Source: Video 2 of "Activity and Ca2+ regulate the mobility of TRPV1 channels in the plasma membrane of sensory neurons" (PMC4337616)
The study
The authors optically record calcium entering through TRPV1, a calcium-permeable ion channel opened by capsaicin, in isolated mouse dorsal root ganglion neurons and in cell lines. They ask how the channels' activity and their position in the plasma membrane can be followed together.

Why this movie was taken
It is part of the basic description of native channels in neurons. One isolated mouse dorsal root ganglion cell is held in whole-cell voltage clamp (-40 mV) and given 100 nM capsaicin, with 2 mM calcium outside. The patch pipette loads Fluo-4 (brighter when calcium rises) and the non-fluorescent calcium buffer EGTA. TIRF microscopy shows only the cell's footprint, within about 100 nm of the coverslip. Single grey-scale panel; red is the authors' superimposed software track of one chosen fluorescent spot. The pale outline is not explained in the caption. About 33 frames per second; printed clock 0.00 to 5.61 s; scale bar 5 µm. The exact time since capsaicin addition is not given.

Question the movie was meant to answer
Where and when do calcium signals appear in the footprint under capsaicin, and how do their brightness and position behave over time?

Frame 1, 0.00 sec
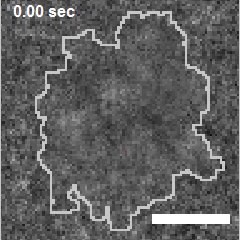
This is the attached underside of a dorsal root ganglion cell, a sensory neuron soma whose footprint (probably what the pale outline marks) spans roughly 11-14 µm. In nociceptors of this ganglion, TRPV1 is a nonselective cation channel that opens to heat, acid or capsaicin, and its inward current depolarizes the cell toward firing. Here the clamp fixes the voltage at -40 mV, so the cell cannot fire freely and calcium keeps a steep inward driving force. Calcium passing through an open channel should bind Fluo-4 close to the pore, while EGTA captures ions that diffuse away, so a local signal should stay confined and fade soon after the pore closes. Brightness then reports channel gating, and position reports where the channel sits and whether it moves. Voltage-gated calcium channels or release from stores could also contribute.

At this moment the footprint is quiet. Fluo-4 shows only weak, broad patches, and no compact spot rises clearly above the noise, even at the red mark where the track starts. Either few channels are open or their influx is too small to detect. The grain outside the cell suggests the image is normalized, so the patches need not reflect resting calcium.

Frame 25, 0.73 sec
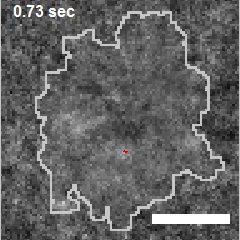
Calcium entry begins at the tracked site in weak, separate bouts. Fluo-4 there lifts out of the background by about 0.1-0.15 s, peaks near 0.4 s, almost disappears at about 0.7 s and is just returning at 0.73 s. One TRPV1 channel or a small cluster, opening repeatedly, would fit. Mouse TRPV1 expressed in cell lines is half-maximally activated at about 0.14-0.21 µM capsaicin (PMC7671684, PMC8172580), so 100 nM should leave channels opening and closing. A signal this dim cannot resolve individual openings.

The source stays put. Its track covers only about 0.3 µm, which error in locating so faint a spot could produce.

Other places join in briefly. A compact spot about 3 µm away, toward the edge, flashes at 0.33-0.39 s, and a small spot in a corner lobe switches on at 0.45-0.48 s. A broader patch near one edge brightens at 0.36 to 0.5 s and again at 0.73 s; it is too diffuse to assign to single channels.

The average Fluo-4 signal of the footprint also edges up after about 0.3 s while the surroundings do not, an early hint of a general rise in calcium beneath the membrane.

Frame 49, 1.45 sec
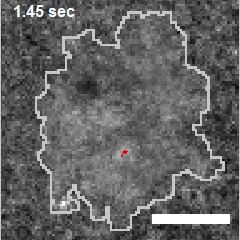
The tracked site becomes a clear point of calcium entry that works in bursts. Fluo-4 there rises sharply between 0.73 and 0.88 s, nearly vanishes at 1.00-1.03 s, surges to its strongest so far at about 1.15 s, stays up with small dips to about 1.39 s, and has almost merged with the surroundings at 1.45 s. This fits a TRPV1 channel, or a few together, alternating between high activity and near closure, with EGTA and diffusion clearing the calcium. The recovery after the first drop to a higher level makes lasting desensitization an unlikely cause of that drop. The glow, about a micrometre across, is wider than a channel because calcium-bound dye spreads.

While bright, the source holds its position, suggesting a channel that is confined or slow on this timescale. The track makes a roughly 0.4 µm excursion at 1.36 s, but the centre of the glow does not shift with it, so this is probably localization error.

The source in the corner lobe flickers throughout and is brightest at about 1.39 s, probably a second site gating independently.

Under these bursts the average footprint signal keeps climbing slowly and is now plainly above the surroundings, so calcium near the membrane is also rising more generally.

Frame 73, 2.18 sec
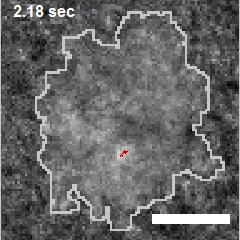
The tracked site keeps switching between activity and near silence in place, so its channel or small cluster was not permanently shut. Fluo-4 there returns at 1.48-1.52 s, fades by 1.58 s, flares at 1.70 s, nearly vanishes at 1.79 s, returns briefly at 1.85-1.88 s, is barely detectable at 1.91-1.97 s, then recovers and is bright by 2.15 s. Intermittent TRPV1 gating at a sub-saturating dose would do this, with EGTA and diffusion clearing calcium between active periods. The track barely lengthens and each flare returns within its span, as expected if the same confined source reopens.

Other spots light briefly while it is quiet: one about 3 µm away toward the cell's interior at about 1.76 s, and one about 3 µm away on another side at 1.88-1.97 s. The source in the corner lobe stays active through most of the interval but dims at 2.18 s. These mismatches mark the flickers as local; the footprint's average signal still climbs slowly beneath them.

About 5 µm away, a dark patch just over 1 µm wide, which had come and gone earlier, persists until about 1.8 s and then fills in. The membrane may have lifted reversibly from the glass, or an organelle displaced dye; in a normalized image, a usually active site falling quiet could look similar.

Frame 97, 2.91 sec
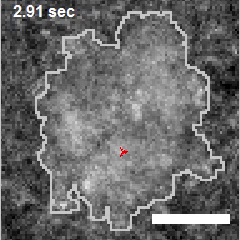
Calcium entry at the tracked site dips, then surges and collapses again in place. Fluo-4 there nearly vanishes at 2.24-2.39 s, returns by 2.42 s, peaks at 2.55 s, remains bright to about 2.73 s and is almost lost by 2.82-2.88 s. This repeated recovery still favours intermittent TRPV1 gating. The track gains a side branch at 2.33 s, while the site is almost silent, so that step is probably a localization error. At the peak the glow does lie about 0.3-0.4 µm off on that side, which a small confined movement or another channel in the cluster could also give, so movement is unproven.

A broader patch about 2 µm toward the edge brightens with the surge, is strongest at about 2.55-2.67 s and outlasts it. Its one-sidedness argues against simple spread from the tracked channel; separate or deeper sources, or membrane shifting closer to the coverslip, are likelier. By 2.85 s a compact near-edge spot is bright at its outer end, where a brief flash had occurred near the start.

The corner-lobe source flickers on its own schedule. A further compact spot, about 3 µm from the tracked site toward the interior, shows faintly at 2.61 s and is clear at 2.91 s, probably the source that flashed there at 1.76 s.

The general footprint brightening is by now about half of the way from its starting level to twice that signal, so calcium near the membrane is building up while the individual sites still blink.

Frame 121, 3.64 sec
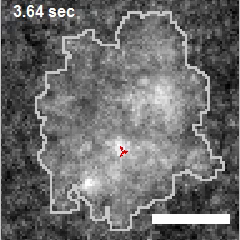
The tracked site enters another active period made of several bursts, supporting repeated gating of the same TRPV1 channel or small cluster. Fluo-4 there reappears faintly at 3.03 s, is clear by 3.15-3.18 s, dips at 3.21 s and again near 3.3 s, peaks at 3.39 s, drops at 3.48 s, and is back from 3.55 s to 3.64 s. The bursts change within one to three frames, about 0.03-0.1 s, so calcium near the pore must be cleared about that fast. The track gains no length. The glow's visible centre sits about 0.4 µm to one side, but the overlay hides part of it, so this does not establish movement.

The near-edge spot, about 3 µm away, behaves as a separate source. It fades at 3.03 s, returns by 3.15 s, dims again as the tracked site peaks, then is brightest at 3.64 s. Voltage and capsaicin are shared, so this mismatch points to local, independent gating of the flickers, above a footprint signal that continues to climb.

The source toward the interior flickers in place, and from about 3.45 s a region 2-3 µm wide beside it brightens strongly. Several nearby channels, deeper calcium or membrane settling closer to the glass could cause that.

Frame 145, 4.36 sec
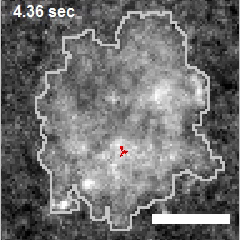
Three compact sites now gate on separate schedules, which marks the flickers as local TRPV1 activity, while the whole footprint goes on brightening slowly beneath them. At the tracked site Fluo-4 is lost from about 3.73 to 3.88 s, flares again from 3.94 s, peaks at about 4.15 s and drops to a moderate level by 4.36 s, with almost no growth of the track. This is another bout from a channel or cluster that stays confined.

The near-edge source, 3 µm away, fades by 3.88 s, stays weak, then returns in place at 4.36 s. About 2 µm from it, the corner-lobe spot is off at 3.64 s, on by 3.76 s, dim at 4.00 s, bright at 4.12-4.18 s, dim at 4.30 s and bright again at 4.36 s. Because both shine together at 4.36 s, a single channel hopping between them is unlikely.

A neighbouring projection flickers at about 3.70 s and then flashes for about 0.15 s, from 3.85 to 3.97 s, probably a brief opening burst. A streak along the opposite edge appears from about 4.30 s; it is elongated, so several channels or membrane settling onto the glass could explain it.

The general rise could be calcium entering through many channels faster than EGTA removes it, or dye still loading; local gating and this slower build-up are not alternatives.

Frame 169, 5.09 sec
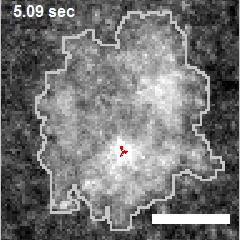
The tracked site goes through further bursts, again without relocating. Fluo-4 there weakens by 4.61 s, flares at 4.79-4.85 s, dips at 4.88-4.94 s and surges again between 5.00 and 5.09 s, while the track does not grow. This is the brightest the site has been, but its surroundings have brightened too: the flares rise above them by about as much as the earlier peaks, so they do not show stronger channel activity, although the display is partly clipped at white here. TRPV1 at this site shows no sign of running down over these five seconds. The bright core, now 1.5-2 µm wide, lies within a fainter halo; calcium-bound dye spreading on a raised background, or neighbouring channels, could widen it.

The streak along the opposite edge stays strong to about 5.03 s, goes out almost completely at 5.09 s, as the tracked site surges. A loss within two or three frames favours closing of clustered channels, though reversible membrane contact is not excluded. The corner-lobe source dims modestly at 5.09 s.

The broad region near the streak forms a bright core at 4.61-4.67 s, then becomes diffuse, probably through several sources or spreading calcium. It has gained more signal than any other part of the footprint.

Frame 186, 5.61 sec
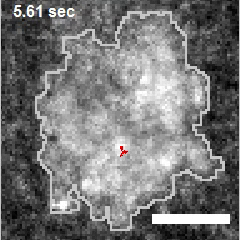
Calcium entry at the tracked site falls quickly, then flickers on more weakly in place. Fluo-4 there is still bright at 5.15-5.18 s, has nearly merged with the surroundings by 5.27 s, returns faintly at 5.33 s and is clearest again at about 5.51 s. Core and halo collapse within about 0.1 s, so calcium must be bound by EGTA or diffuse away fast once TRPV1 influx falls. The weak return suggests fewer openings, or fewer active channels in a cluster.

The other sites do not follow. The opposite-edge streak is back by 5.15 s after being out for only about 0.06 s, dims at 5.27 s and is strong at 5.33-5.36 s. The near-edge source has a strong flash at 5.39 s, while the corner lobe is dim; the lobe is bright again by 5.45 s and at 5.61 s. The spot about 3 µm from the tracked site that flashed near 1.9 s is compact again at 5.33 s and at 5.61 s. Nearly all of the footprint now outshines its surroundings, and its average rise begins to level off.

The whole track spans only about 0.6-0.7 µm. A membrane protein diffusing freely at 0.1 µm²/s would typically move about 1.5 µm in this time. In another cell line, photobleaching recovery gave faster TRPV1 diffusion, about 0.7 µm²/s at rest, but a smaller mobile fraction after capsaicin (PMC7370190). The source is therefore probably confined, although no position can be read while it is silent.

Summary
Under capsaicin, with the -40 mV clamp driving calcium inward, this sensory neuron shows two overlapping calcium signals: local spots that flicker in place, most simply TRPV1 opening and closing, and a slow brightening of the whole footprint. Fluo-4 lights up near the open pore, while EGTA and diffusion clear calcium within about 0.1 s once influx falls. At 0.00 s the footprint barely differs from its surroundings. The tracked site shows weak bouts from about 0.1 s and rises sharply by 0.88 s. It then bursts repeatedly, with peaks at about 1.15, 1.70, 2.15, 2.55, 3.18, 3.39, 4.15, 4.82 and 5.15 s, and near-silent gaps at about 0.70, 1.79, 1.94, 2.36, 2.85, 3.8 and, less completely, 5.27 s. Its peaks stand out from their local surroundings by a similar amount from about 0.9 s on; the later ones look brighter mainly because the background has risen. This fits intermittent gating of one channel or a small cluster. Sources in the corner lobe, near the edge, in two projections and along the opposite edge brighten on schedules essentially uncorrelated with it. The footprint average rises almost steadily from about 0.3 s, reaches half of its rise by about 2.9 s and begins to level off after 5.3 s.

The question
The movie answers this partly. Calcium signals appear at scattered spots, both inside the footprint and along its margins, and brightness repeatedly rises and falls over tenths of a second or less. The corner-lobe source recurs in place from 0.45 s, the near-edge source from 0.33 s, and a spot seen at about 1.9 s is lit again at 5.33 s. The tracked spot stays within about 0.6-0.7 µm and its track reaches no new extent after 2.33 s, so this source is confined or slow, close to localization error. Its brightness shows no separable levels, so openings cannot be counted. In another neuron from the same study, an immobile site at the same dose steps cleanly between two levels, which makes channel gating a reasonable reading here. The movie does not establish that each spot is one channel, or that TRPV1 carries the calcium: it shows no simultaneous current, antagonist or capsaicin-free control.

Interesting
1. Nearly every part of the footprint brightens between 0.00 and 5.61 s, while the area outside dims. TRPV1 influx may outpace EGTA as capsaicin acts, or Fluo-4 may still be loading. The rise is clear, its cause is not. Test: record without capsaicin or calcium, and co-load a calcium-insensitive dye.

2. The rise is uneven: the region inward of the opposite-edge streak gains about twice the typical amount, while part of the interior stays dim. Channels or their regulators may be concentrated locally, or adhesion may differ. I am fairly sure of the pattern and unsure of the cause. Test: label membrane and TRPV1 in the same footprint, or image footprint height.

3. Several sources stay put while flickering, and the opposite-edge streak goes out for only about 0.06 s near 5.1 s. Anchored channels or clusters would do this; neighbouring channels replacing one another is also possible. I am fairly sure the sites recur, but not of what holds them. Test: compare spot brightness with clamp current, track labelled TRPV1 through silent periods, and disrupt actin or deplete cholesterol.

